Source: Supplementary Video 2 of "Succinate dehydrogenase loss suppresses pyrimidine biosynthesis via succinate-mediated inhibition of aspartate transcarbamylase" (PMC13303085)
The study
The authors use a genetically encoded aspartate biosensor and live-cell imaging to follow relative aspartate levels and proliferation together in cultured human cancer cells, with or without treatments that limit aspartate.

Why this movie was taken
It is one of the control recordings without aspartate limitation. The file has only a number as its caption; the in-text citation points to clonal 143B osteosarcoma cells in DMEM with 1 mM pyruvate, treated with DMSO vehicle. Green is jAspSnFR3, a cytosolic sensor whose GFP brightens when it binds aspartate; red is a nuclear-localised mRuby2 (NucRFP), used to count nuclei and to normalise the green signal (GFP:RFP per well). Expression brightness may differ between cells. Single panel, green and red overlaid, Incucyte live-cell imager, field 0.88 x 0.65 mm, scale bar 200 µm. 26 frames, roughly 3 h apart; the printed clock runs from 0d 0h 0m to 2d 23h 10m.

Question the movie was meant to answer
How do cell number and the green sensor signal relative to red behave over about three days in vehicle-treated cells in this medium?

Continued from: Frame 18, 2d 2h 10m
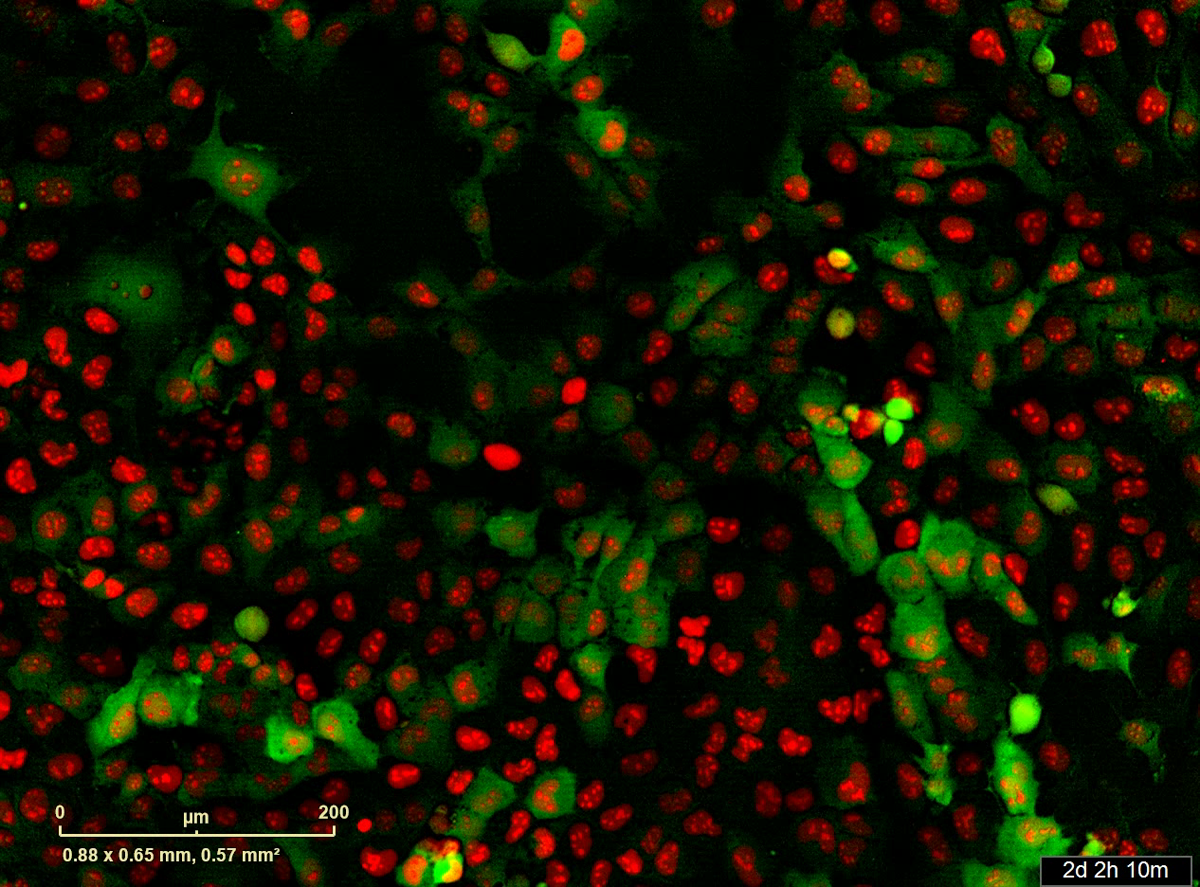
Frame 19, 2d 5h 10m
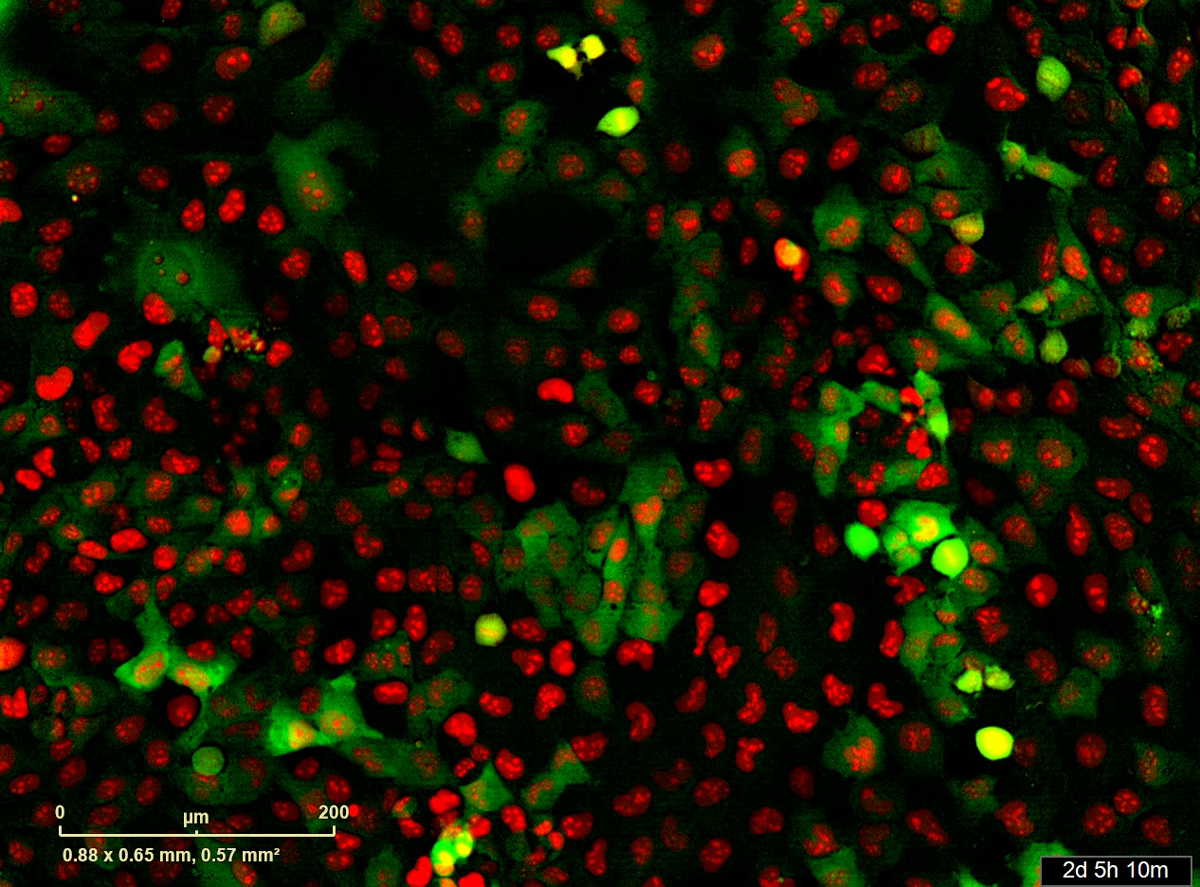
Division continues in a culture approaching confluence: about 460 nuclei now occupy the field, up from about 400, with overlap and migration adding some uncertainty. At the upper centre, two cells rich in both NucRFP and jAspSnFR3 were spread three hours ago; one has probably become a compact bright pair, and its neighbour has rounded up. Their signals overlap through the cell bodies, consistent with an open nuclear envelope. More rounded cells and a compact pair in the right-hand chain suggest further divisions.

The two bright bodies at right centre have apparently lengthened into attached cells, so fresh daughters are now likelier than dying cells. On the left, a tight group of nuclei has dispersed as cells migrated into open substrate, while NucRFP fragments below it probably mark apoptosis.

The four lower-left daughters remain spread without brightening again, and other spread cells show no shared jAspSnFR3 decline, so rounding still explains the brightest signals better than an aspartate surge.

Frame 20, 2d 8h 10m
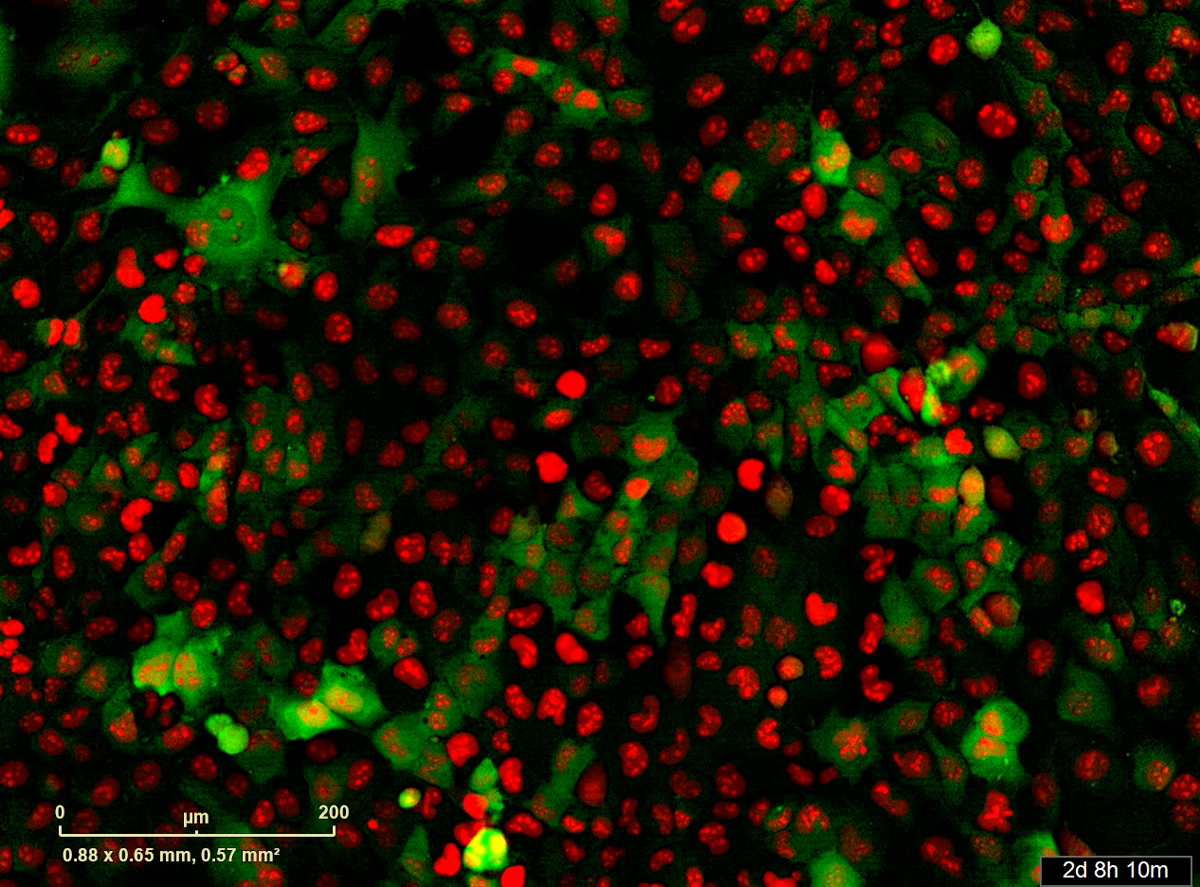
The culture keeps dividing as it nears confluence: roughly 540 nuclei now occupy the field against about 460, with overlap and migration still blurring the count, and cells are closing the upper gap. Several cells that were rounded three hours ago appear to have completed mitosis. A rounded cell at lower right, with NucRFP and jAspSnFR3 mixed throughout, has probably become two adjoining daughters with separate nuclei, and the compact pair and its neighbour at upper centre have given way to a chain of attached, elongated cells.

At right centre, a low sheet of adjoining cells replaces the two intense rounded cells and their bright neighbour. Its jAspSnFR3 is far dimmer, most simply explained by division and spreading, though I cannot trace each cell. Other cells are newly compact, including strongly NucRFP-positive, sensor-poor ones near the centre, so mitotic entry continues despite crowding. Small condensed NucRFP bodies at lower centre-right could be dying cells or fresh daughters.

Spread sensor-positive cells, including the lower-left daughters, still show no shared jAspSnFR3 decline. Across the field, though, displayed jAspSnFR3 relative to NucRFP is now about a third of its starting value; fewer nuclei have detectable sensor beside them than at the start.

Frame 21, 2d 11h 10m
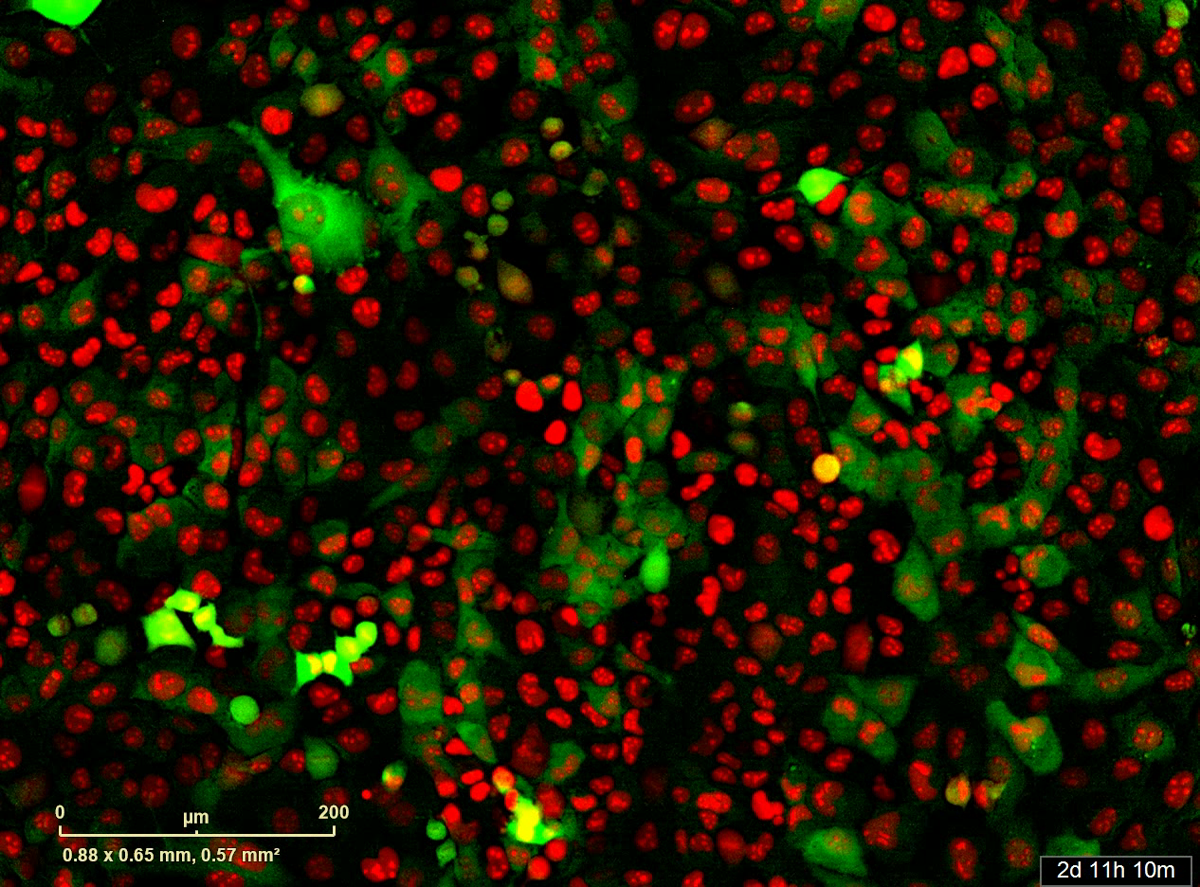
Mitosis continues in a crowded culture, now roughly 650 nuclei against about 540, with overlap and migration limiting the count. The four lower-left, sensor-rich daughters have become two tight groups of compact cells, probably dividing nearly together. They last divided around 1d 23h, so this lineage apparently cycles in about 12 h, close to the roughly 13 h net doubling of the field over the preceding day. Their jAspSnFR3 surges as they compact, but their area shrinks by about 40% and the summed sensor stays similar, allowing for clipping, so thickness is enough to explain it.

Strongly NucRFP-positive cells near the centre have probably divided too, leaving close, smooth nuclei. On the left, NucRFP fills a sensor-poor cell with a brighter band across its middle, suggesting a metaphase plate. Small, smooth bodies with mixed signals, several in pairs, have appeared around the upper gap and are probably fresh daughters, although a few with blebs could be dying.

The giant upper-left cell, perhaps polyploid, has migrated and retracted its broad arm. It brightens without covering much less area, and its summed sensor has roughly tripled since 2d 5h, so thickness alone does not account for it. More sensor protein or more aspartate is possible, and its dim flat margins may have been undercounted earlier. Most spread cells show no shared jAspSnFR3 decline.

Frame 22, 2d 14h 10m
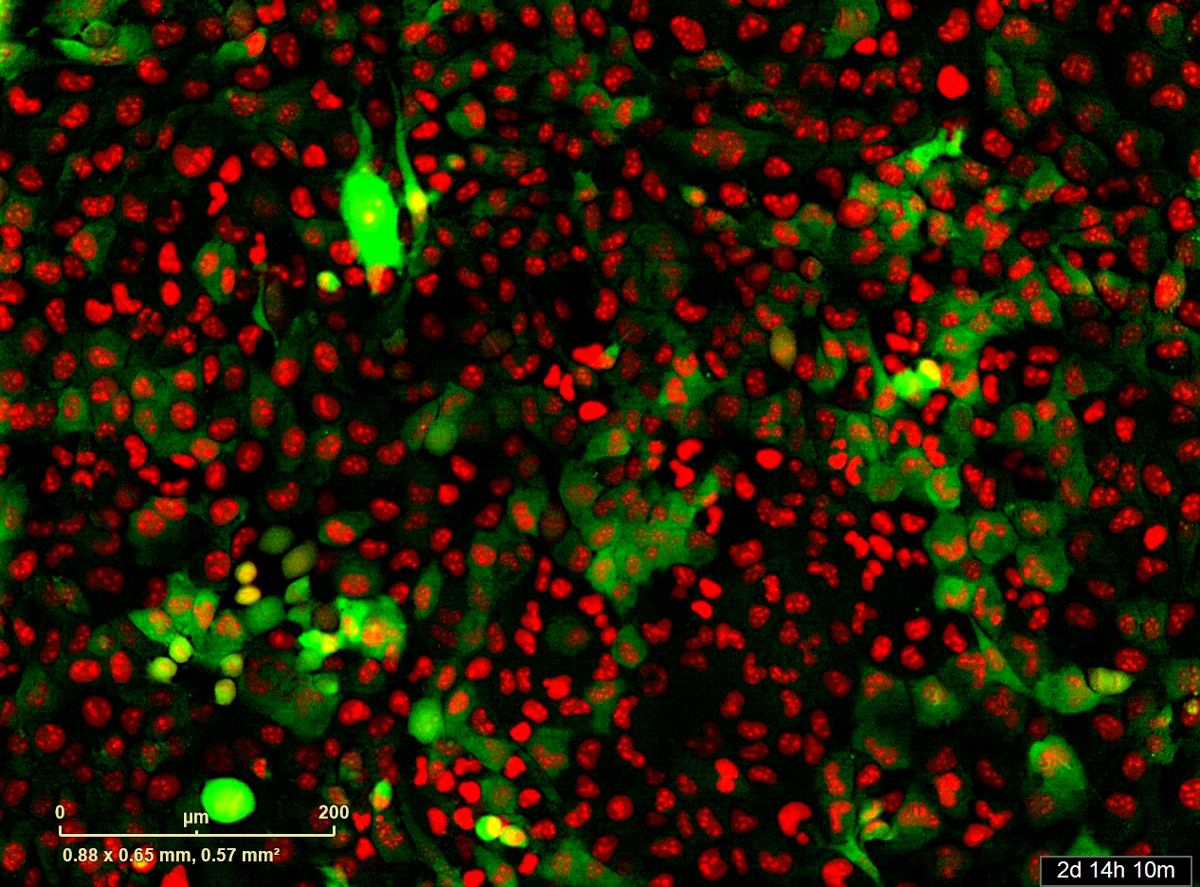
Division and respreading continue in a nearly closed layer, with about 750 nuclei against about 650, most of the gain in the upper part of the field. The two sensor-rich groups at lower left have mostly flattened, and their jAspSnFR3 dims, completing another shape-linked rise and fall. Around them, small smooth bodies with mixed NucRFP and jAspSnFR3, several in pairs, are probably fresh daughters, though dying cells can look similar. The metaphase-like cell at far left is gone and small nuclei occupy its area, consistent with division.

The giant upper-left cell contracts further and saturates the sensor, yet still shows discrete NucRFP foci like the nucleolus-like spots seen before. An intact nucleus is therefore likely, favouring retraction over mitosis. Its summed sensor is at least as high as three hours ago even with clipping, so contraction probably adds to a real gain in sensor signal. A large, newly rounded sensor-bright cell at lower left, nearly 40 µm across, could be mitotic or dying.

Most of the small round bodies around the upper gap have given way to small, flat nuclei, as expected of daughters that respread. Spread cells show no shared jAspSnFR3 decline.

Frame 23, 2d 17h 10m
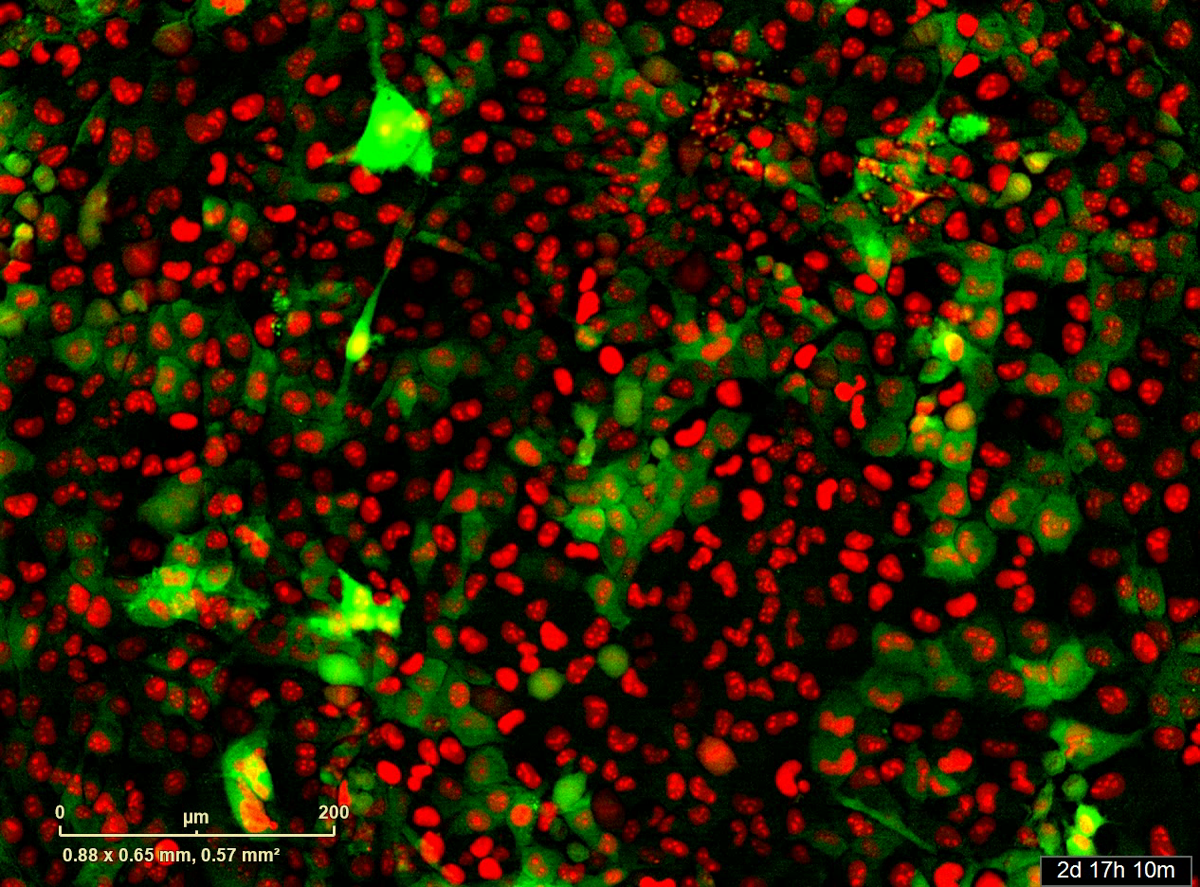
Division and respreading still dominate, with about 820 nuclei against about 750, but death is now more conspicuous. At upper centre-right, a large cell with a broad, two-lobed nucleus has gone, and NucRFP-positive fragments lie almost at its former position, so it probably underwent apoptosis, perhaps after an earlier division error. A second fragment cluster lies among sensor-positive cells to its right. Two local deaths do not show an aspartate shortage.

The large, round, sensor-bright cell at lower left has become an elongated body with bulky, multilobed NucRFP masses, and a thin dark border already separates at least two parts. Mitotic exit with poorly segregated chromosomes is therefore likelier than death, as might happen if the large parent was polyploid, though overlapping neighbours are possible. The small mixed-signal pairs above it have disappeared without obvious debris, supporting fresh daughters that respread.

The giant upper-left cell and its spindle-shaped neighbour move apart, the giant still with nuclear foci, which fits retraction during migration. Spread cells show no shared jAspSnFR3 decline.

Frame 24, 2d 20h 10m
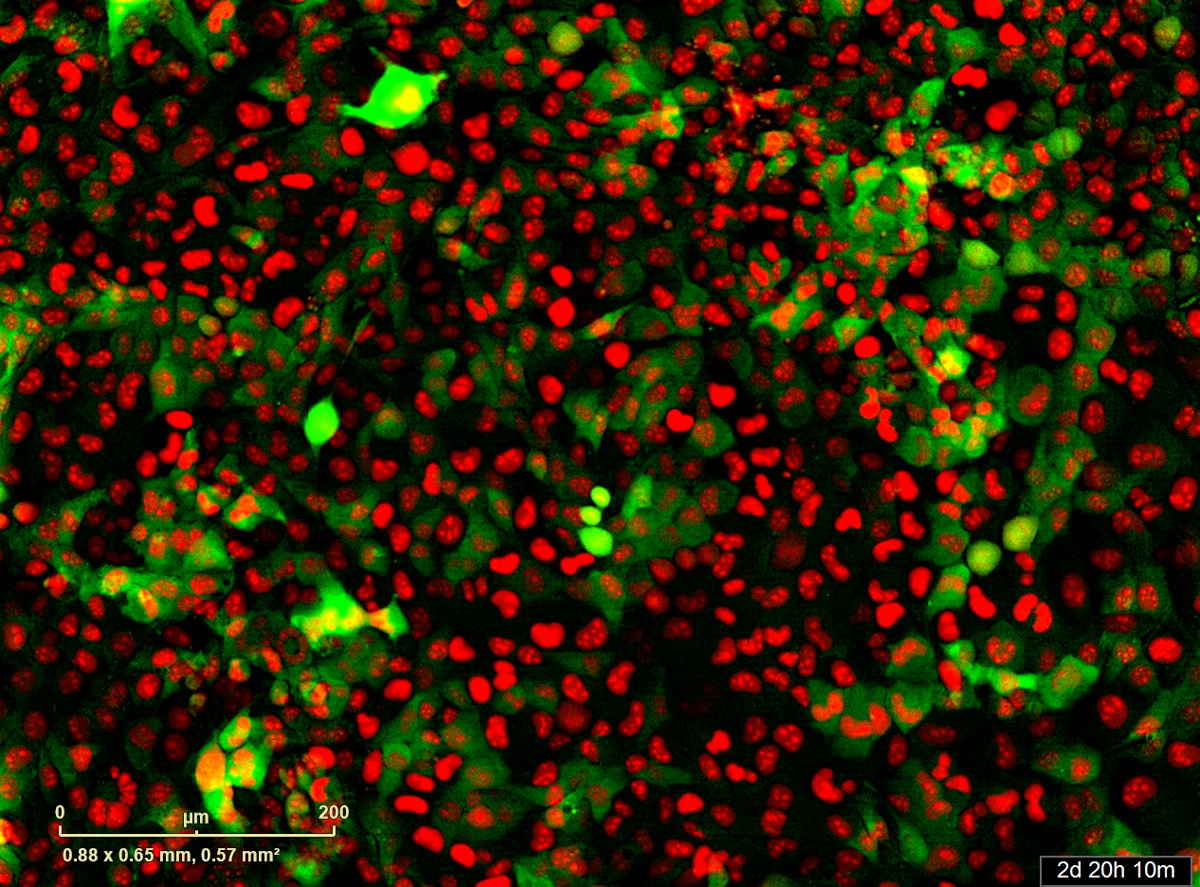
Mitosis continues even in this almost fully packed layer, now about 900 nuclei, most of the recent gain having come in the upper field. At the centre, a sensor-rich patch now carries three smooth, compact bodies with mixed NucRFP and jAspSnFR3, probably one rounded cell and two fresh daughters. A similar compact pair appears at right centre, while the earlier rounded cells below the centre are no longer evident, consistent with division and respreading. The spindle-shaped neighbour of the giant cell has apparently migrated downward and become lemon-shaped, with no distinct nucleus, so it may be entering mitosis, although sensor saturation could hide the nucleus.

The lower-left body with bulky NucRFP masses is now several cells with clear borders. Their nuclei remain lobed or multiple, so the cells have separated but chromosomes were probably missegregated.

Of the two upper fragment clusters, the left one has tightened into an irregular NucRFP clump with scattered debris, while the right one is no longer distinct, through drift or uptake by neighbours. Spread cells still show no shared jAspSnFR3 decline, arguing against a large aspartate shortfall.

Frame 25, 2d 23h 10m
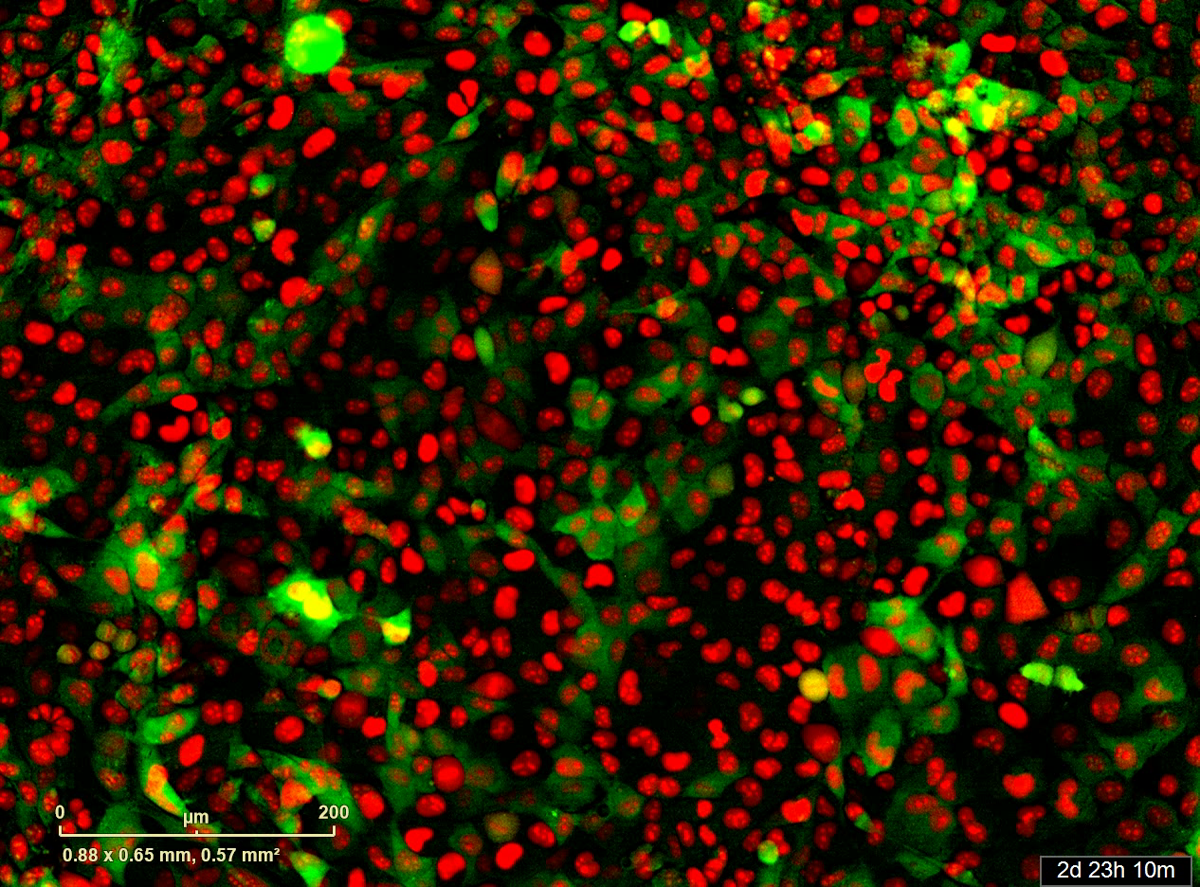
The culture ends the recording still dividing. The three compact central bodies have become a flat, dimmer sensor-positive patch with distinct nuclei, so mitosis and respreading are likely. New tight, sensor-bright pairs appear at the upper margin and lower right. At lower left, four rounded cells share mixed signals, some with NucRFP bars resembling metaphase plates.

The lemon-shaped cell has shrunk to one condensed body with a ragged edge, favouring death over the mitosis I suggested. The giant cell has probably moved and become a saturated sphere, so mitosis or detachment is now plausible.

About 900 nuclei are now present, hardly more than three hours ago. From about 40, that implies a net doubling time near 16 h overall, if migration balances. The last nine hours run at roughly half that rate, with the lower field almost level, so crowding is probably slowing net growth, although overlapping nuclei are also missed. Spread sensor-positive cells retain jAspSnFR3, consistent with aspartate supply sustaining this expansion. The field's displayed ratio to NucRFP ends at little more than a quarter of its starting value, level since about 2d 11h; only calibrated well-level data can say whether any of that fall is aspartate.

